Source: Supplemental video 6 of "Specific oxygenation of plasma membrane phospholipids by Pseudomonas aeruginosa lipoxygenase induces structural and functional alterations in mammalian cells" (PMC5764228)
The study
Pseudomonas aeruginosa secretes a lipoxygenase (PA-LOX), an enzyme that oxygenates polyunsaturated fatty acids. The authors incubate purified recombinant PA-LOX with human red blood cells and cultured human lung epithelial cells (A549), analyse the membrane lipids and examine the cells.

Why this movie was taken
To follow live A549 cells during the incubation, for comparison with control wells given only PBS. Pre-confluent cells in one well of an 8-well glass-bottom slide received PA-LOX (250 µg/ml, 200 µl) after the initial image. One randomly selected spot, single panel, grey-scale transmitted light (20x DIC, 488 nm laser); no fluorescent marker. Images every 5 min for the first hour, then every 15 min, about 16 h in total, so frame spacing is uneven. No printed clock or scale bar.

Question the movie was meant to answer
What, if anything, happens to the shape, integrity and behaviour of A549 cells during incubation with PA-LOX?

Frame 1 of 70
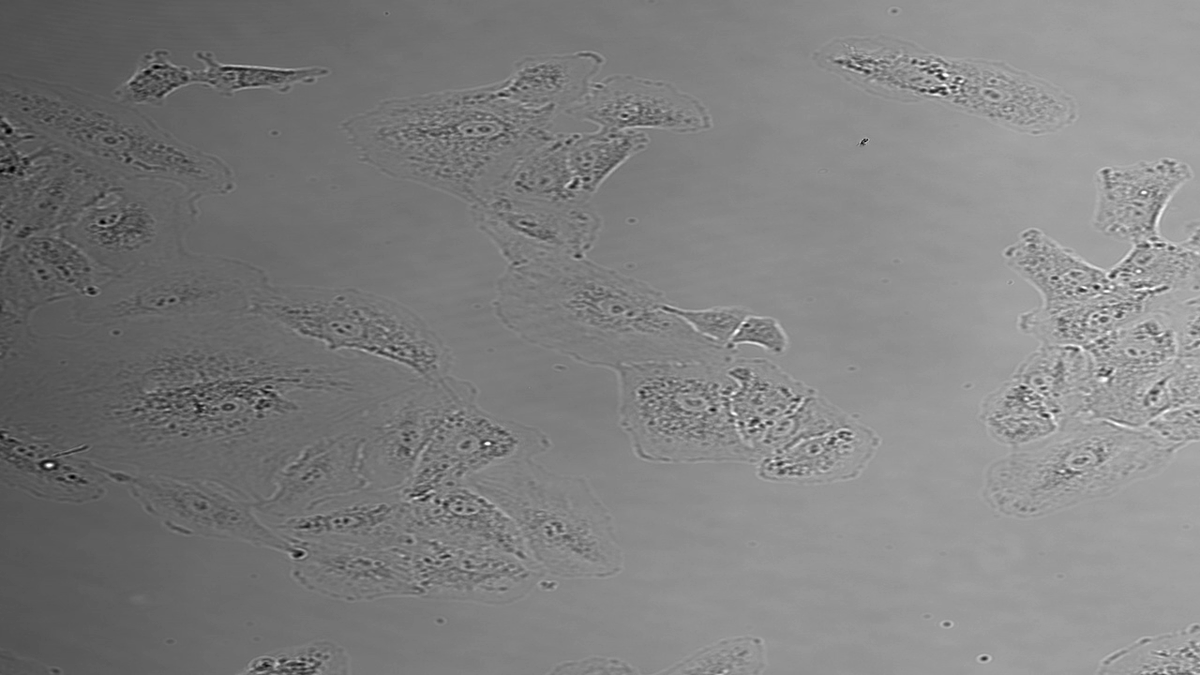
These are A549 cells, a human lung adenocarcinoma line with some traits of alveolar type II epithelium. They hold to the glass through integrin adhesions, push out thin actin-driven lamellae, and join neighbours into loose islands with free edges where they can still migrate and divide. Their plasma membrane is the structure under test. PA-LOX oxygenates polyunsaturated fatty acids, and if it reaches those in membrane phospholipids it would leave hydroperoxides that may disturb packing and permeability. Cells normally counter such damage with lipid-peroxide-reducing enzymes such as GPX4 and by membrane repair and turnover. Failure would probably appear as blebbing, swelling, retraction or lysis; successful coping as continued spreading, movement and division.

PA-LOX was added after the initial image, so this frame should be the untreated baseline. The cells look intact: most are flat, with continuous margins, oval nuclei with distinct nucleoli, and granular organelles gathered around the nucleus, probably mitochondria, lysosomes and lipid-rich bodies. Broad lamellae border the islands, while concave edges between some neighbours suggest actomyosin tension across anchored contacts. The population is already uneven, from one enormously spread cell to small, narrow, contracted ones, so such shapes cannot later be blamed on the enzyme by themselves.

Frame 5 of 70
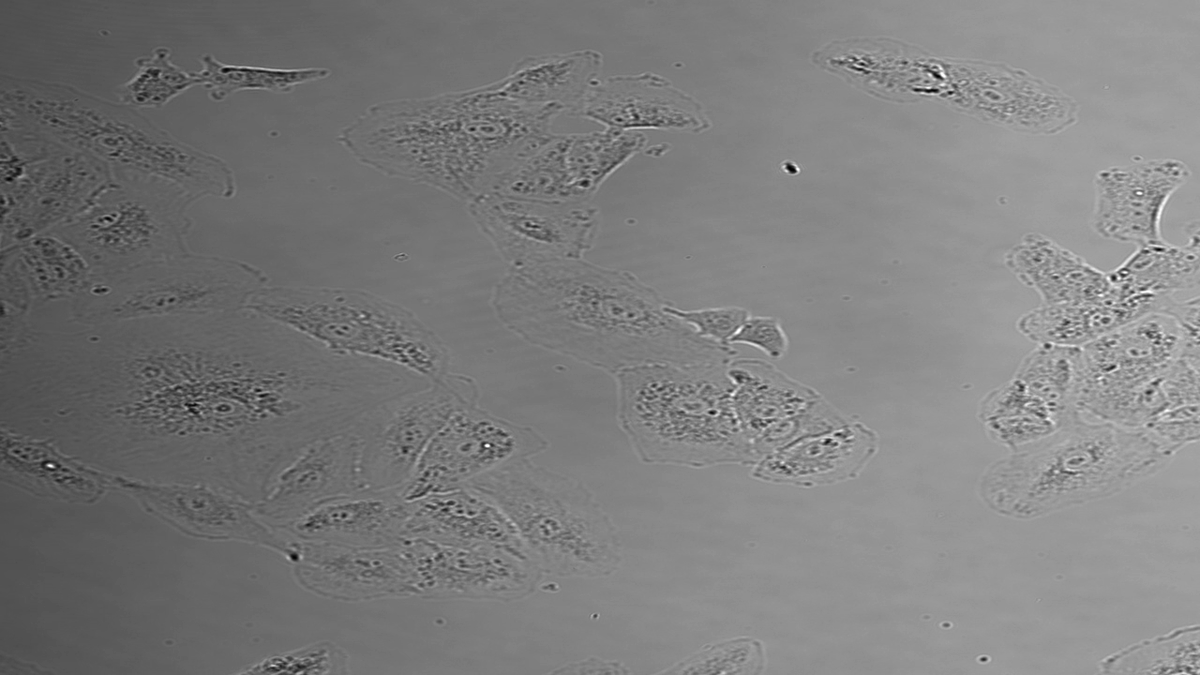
About 20 minutes in, the A549 cells still behave as intact, attached cells. Their nuclei and nucleoli remain defined, spread cells keep their footprints, and none visibly swells, blebs extensively or lyses. If PA-LOX is already oxidising membrane lipids, the damage is below what transmitted light can reveal, or the cells are repairing it.

The clearest activity is at the free edge of the right island, facing the open gap. One cell's thin lobe develops a thick, curled margin, then becomes a fuller, rounded protrusion with granules closer to its edge. This is probably an actin-driven ruffle followed by cytoplasm moving into the lobe. A local pressure-driven bulge is possible, but neighbouring margins shift only slightly, so this is not a shared injury response. Granules also rearrange within several cells, consistent with continuing organelle transport. Such ruffling is ordinary for migrating epithelial cells and cannot be credited to the enzyme without the PBS wells.

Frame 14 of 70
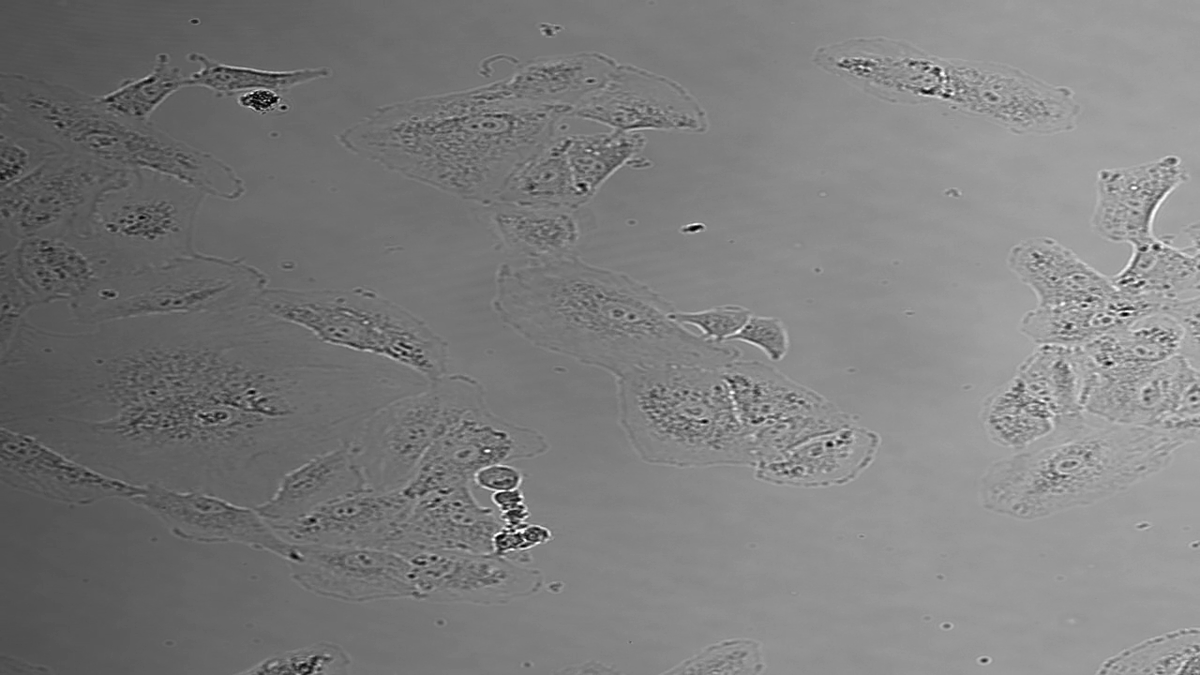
One A549 cell at the free edge of the compact island beside the giant cell has rounded up and broken into a row of bodies, most probably a division with a strongly blebbing cortex. It was still spread at about 30 minutes, pulled in its lamella by 35 minutes, and was a smooth, sharply bounded teardrop on a thin tether by 50 minutes, as in mitotic rounding, when cells loosen adhesions and stiffen their cortex. By an hour it had stretched into a chain, and at about 75 minutes it has a smooth, rounded body at one end, a granular cluster at the other and a narrow beaded waist between. Cytokinesis with blebs, formed where contraction pushes membrane off the cortex, would give this order. Apoptotic fragmentation could look much the same at this moment; whether the pieces re-spread would decide. It is not the swelling and rupture expected of ferroptosis, the death most linked to lipid peroxidation.

The neighbours keep their nuclei and footprints, and cells elsewhere still ruffle, so the layer is not failing. The dark granular clump near the narrow cell pair drifted in, probably the remains of a dead cell from elsewhere.

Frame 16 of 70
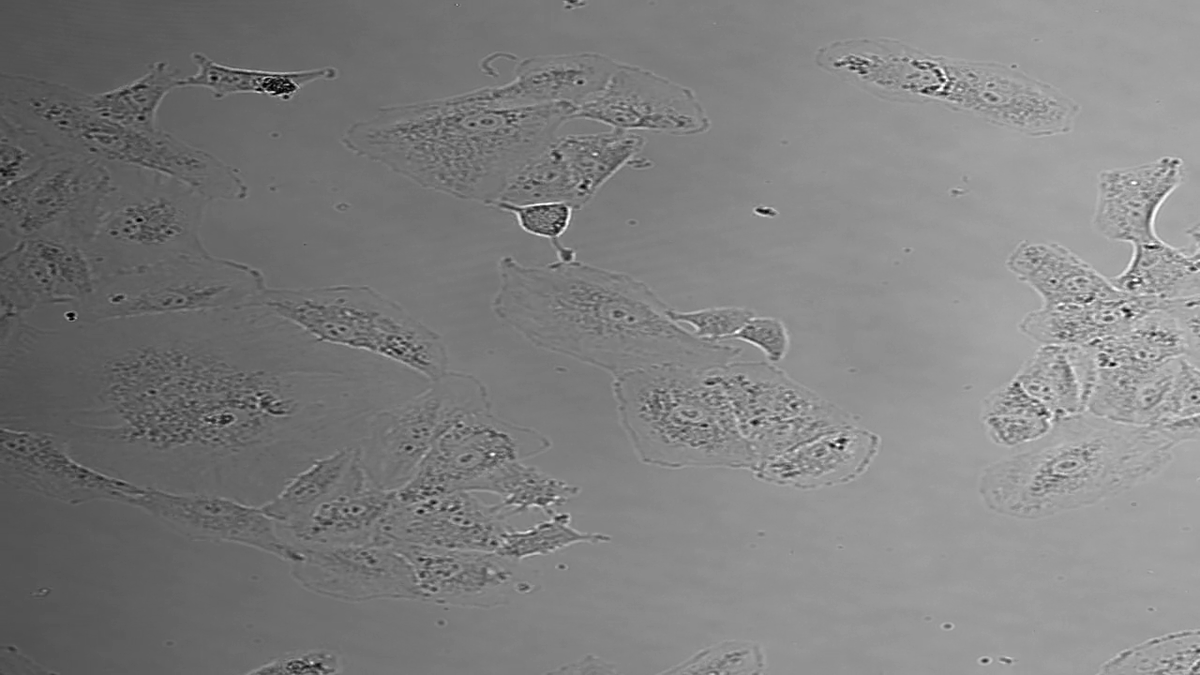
The blebbing cell at the compact island's free edge has divided. By about 90 minutes two angular bodies occupy its place, and by 105 minutes both have flattened against the glass and extended pointed processes across the gap between them. Apoptotic fragments do not re-spread, so this was mitotic rounding followed by a turbulent cytokinesis, in which cortical contraction pushes out blebs that the actin cortex probably reclaims. The daughters are now rebuilding adhesions and lamellae, so after more than an hour with PA-LOX this cell could still complete division, although their long-term survival remains to be seen.

The small cell bridging two central islands now pulls in its lamella within 15 minutes, then compacts into a smooth body held by thin tethers, probably retraction fibres. It may be entering mitosis too, but early death or contractile detachment would look similar; re-spreading or fragmentation will decide. The dark clump has reached the narrow pair and now sits on one of its cells, which keeps its outline beneath. The other cells largely keep their footprints.

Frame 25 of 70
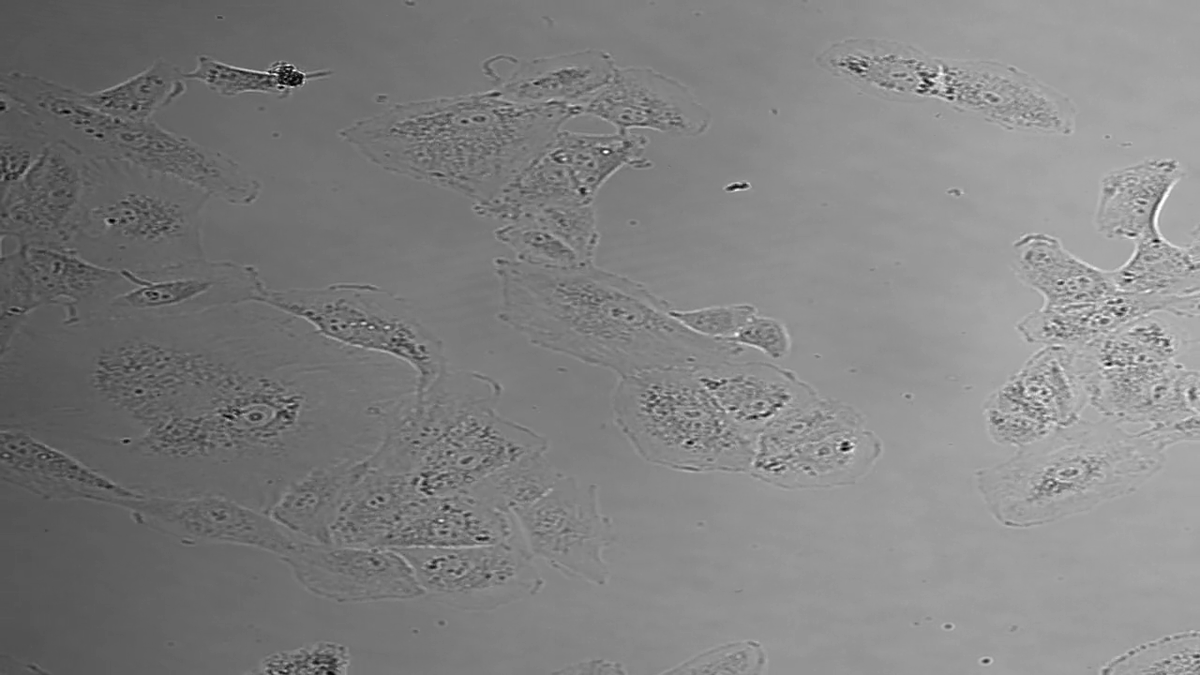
The cell that bridged the two central islands was dividing, not dying. Its compact body has become two angular bodies by 2 hours, and over the next hour or so both flatten against the glass; by about 4 hours they are thin, granular cells in contact with their neighbours. Its earlier retraction therefore fits mitotic rounding, with the tethers probably preserving attachment sites for rapid re-spreading. The compact island's earlier daughters have also spread, one into a broad fan with a thin lamella, closing most of the gap between them. Two cells have thus completed division and rebuilt adhesions after PA-LOX was added, which argues against acute, general membrane failure, though not against sublethal lipid oxidation.

The elongated cell bordering the giant cell keeps throwing up short, curved ridges at its free edge, consistent with actin-driven ruffling. Just above the giant cell, a neighbour's granular body has shortened into a compact spindle, probably repolarising or beginning to retract; the dark rod at its tip is drifted debris, not a process. A cell cut off by the field edge also pulls in at about 2 hours and soon looks granular and spread again. No cell visibly lyses.

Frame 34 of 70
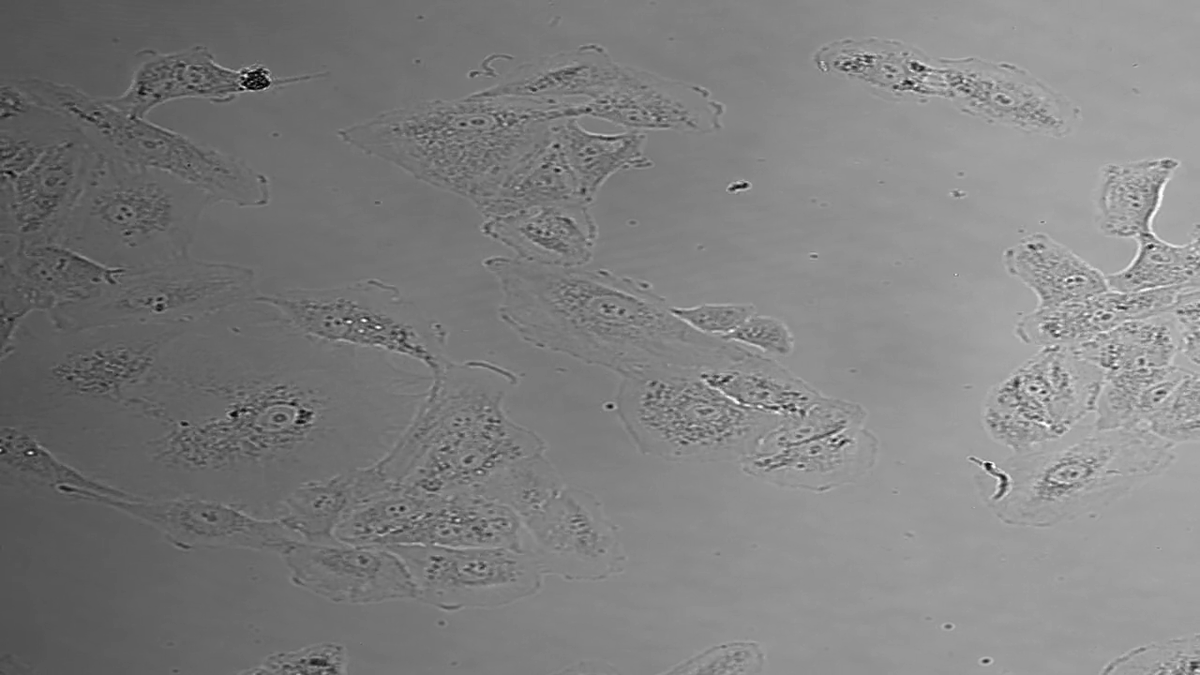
Between about 4 and 6.25 hours the A549 cells mainly rearrange their contacts and spread, with no visible lysis or general retraction. The spindle-shaped neighbour above the giant cell resolves the earlier uncertainty: over roughly two hours its compact body flattens into a broad, thin sheet, so its narrowing was reversible. Lowered cortical tension and renewed actin-driven spreading would probably explain this.

The compact island's free edge also pushes a ruffled lobe up along the giant cell's border. The narrow pair near the dark clump draws together until its cells are hard to tell apart; the clump moves inward with them while a thin retraction fibre stays behind, so it is probably stuck to the cell surface. Within the giant cell's area, granules gather into two more separate groups, suggesting organelle redistribution.

This coordinated adhesion and movement argues against extensive membrane failure, but cannot exclude sublethal lipid oxidation.

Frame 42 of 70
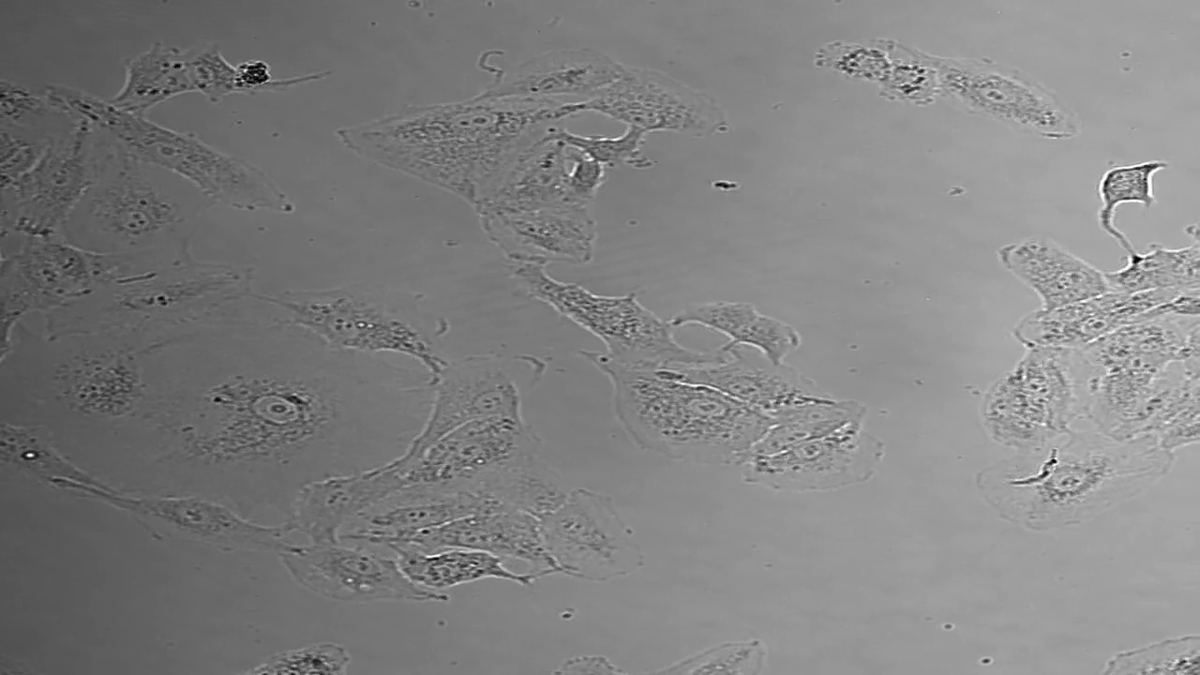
Two more A549 cells divide almost in step between about 6.25 and 8.25 hours. In the elongated pair by the open gap, one cell pulls in over 15 minutes and by 7.5 hours is a compact, sharply bounded oval; the small triangular cell in the upper central island rounds up at the same time, held by thin tethers. By 7.75 hours each has become two touching, rounded bodies, the shape expected when an actomyosin ring has pinched the cell in two. By 8.25 hours the pair's daughters are flattening beside their spread partner, and one daughter of the triangular cell has spread out while the other is still compact. Tethers left on the glass probably guide this quick return.

Three other cells then contract: one at the right island's edge, left on a thin tether; the large cell of the central island, which loses its broad lamella within about 15 minutes; and one at the compact island's lower margin. Mitotic entry is plausible, but contractile retraction or early injury would look alike at this stage. Their neighbours stay spread and no cell visibly lyses, so the cell cycle and adhesion machinery still work in many cells after eight hours of PA-LOX.

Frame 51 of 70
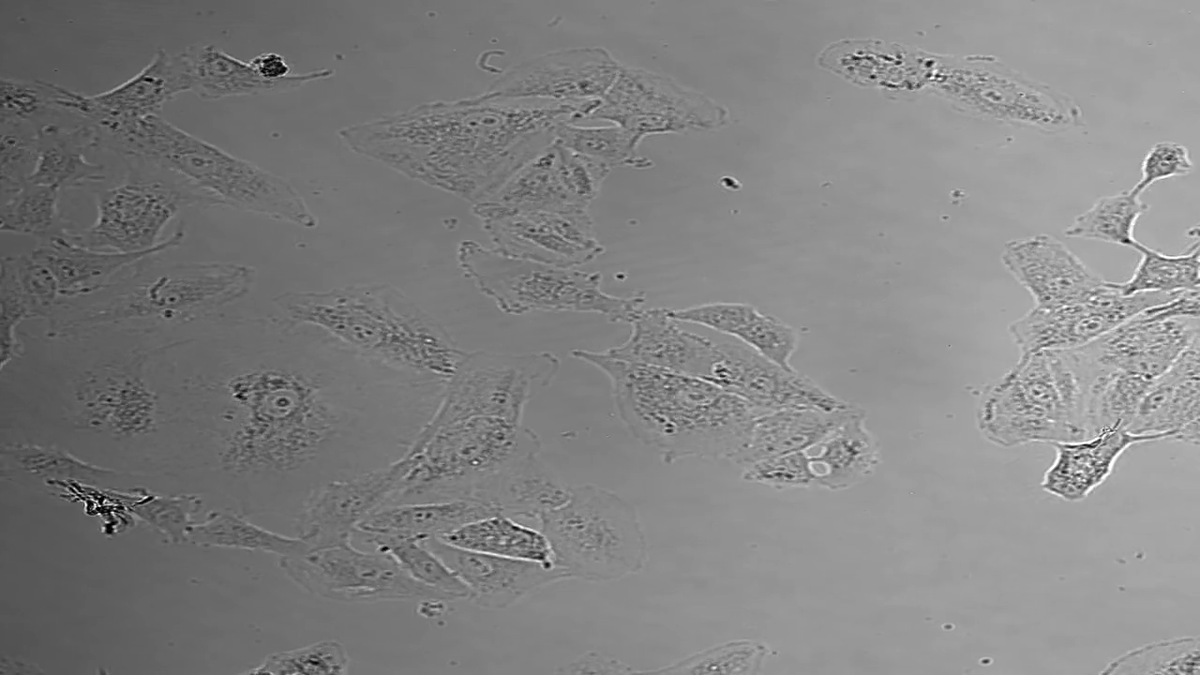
A549 cells are dividing repeatedly between about 8.25 and 10.5 hours. All three cells I left unresolved were entering mitosis: each rounds up, becomes two bodies by about 8.75 to 9.25 hours, then flattens. The central island's daughters move apart as they spread. The right island's daughters remain joined by a thin strand, perhaps a cytokinetic bridge or retraction fibre, and the outer one is still compact.

Three more cells divide, one at the giant cell's lower border, one at the central island's lower tip and one in the left island. Each goes from a compact body to two within about 15 minutes, as expected for actomyosin-ring cytokinesis. Between the tip daughters, the notches on either side of the furrow become two clear, rounded spaces flanking a thin bridge, probably cell-free gaps enclosed as the daughters flatten around it.

The broad cell below the right island now pulls in its lamella within 30 minutes, and another cell in the compact island contracts; fates unknown. A cell cut off by the field edge also contracted and re-spread. The dark, stringy mass now beside the giant cell is probably settled debris, though local death is possible. Continued division argues against widespread loss of membrane integrity, but only the PBS wells can show whether its rate is altered.

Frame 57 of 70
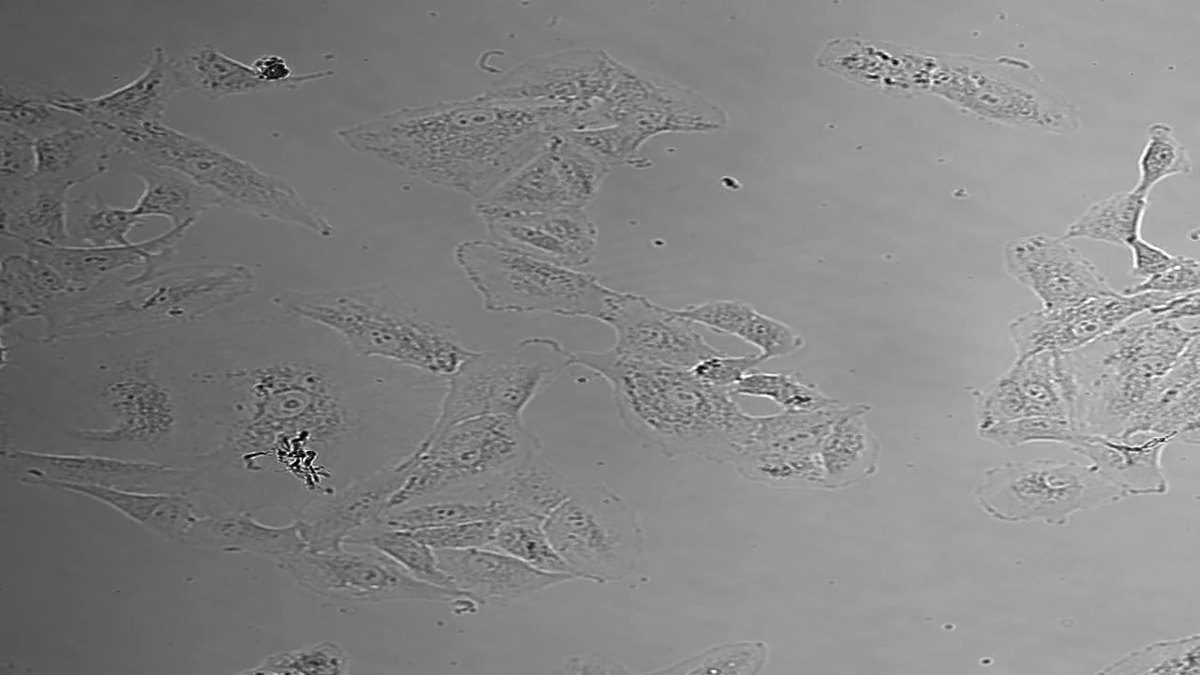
Between about 10.5 and 12 hours, A549 cells keep dividing, with five cells in four islands each giving two bodies. Both contractions I left open were mitotic: the compact island's cell splits within about 15 minutes, and the broad cell below the right island rounds up, then divides by 11 hours. One of its daughters spreads into a wide, thin fan within roughly 30 minutes, so its adhesion and actin machinery still work.

The left island's cell holds a compact, rounded form for about 45 minutes before splitting, probably while its spindle aligns chromosomes. A cell at the right island's upper edge also divides, and a central island cell has only just separated, its daughters still dense.

The clear spaces between the tip daughters first merge into one angular gap and then close as their margins meet, which fits a cell-free gap rather than vacuoles. The compact island's lamella has also advanced until it touches the central island, beginning to link the two sheets. The dark mass crosses to the compact island's border and returns over the giant cell, favouring mobile debris over local death. No cell visibly lyses, though sublethal lipid oxidation remains possible.

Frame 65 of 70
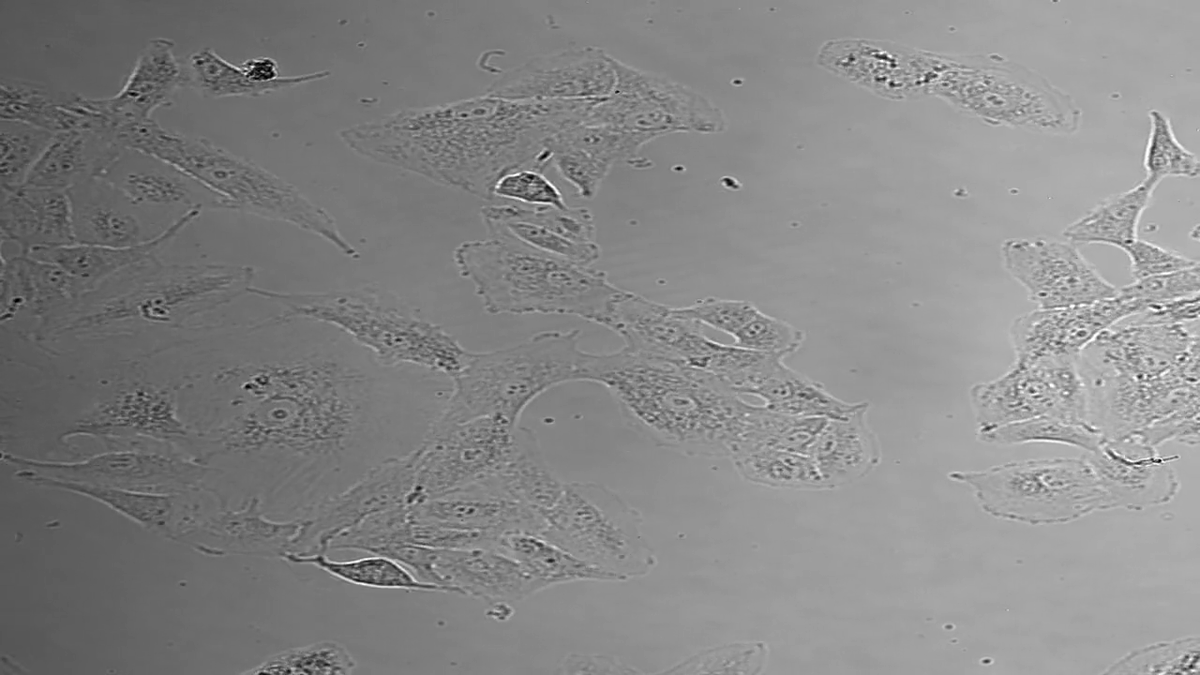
Between about 12 and 14 hours, the A549 cells mostly finish rebuilding after division, and two more pull in. The dense daughters I last saw in the central island flatten within roughly an hour and now sit as thin, granular cells against their neighbours, so their adhesions recovered. In the left island, spreading cells have closed the gap around the recent division. Below the right island, one daughter extends a pointed process while its partner's angular edge becomes a rounded lamella, probably through renewed actin assembly.

A cell in the upper central island and another at the compact island's lower edge contract within about 30 minutes, late in this interval. The first becomes compact and sharply bounded, the second a spindle held by tapered ends. Earlier cells suggest mitotic entry, but injury remains possible until they divide or fail to re-spread.

The dark clump crosses the giant cell and leaves the field; that cell's nucleus and nucleolus remain intact beneath, confirming mobile debris. No cell visibly lyses.

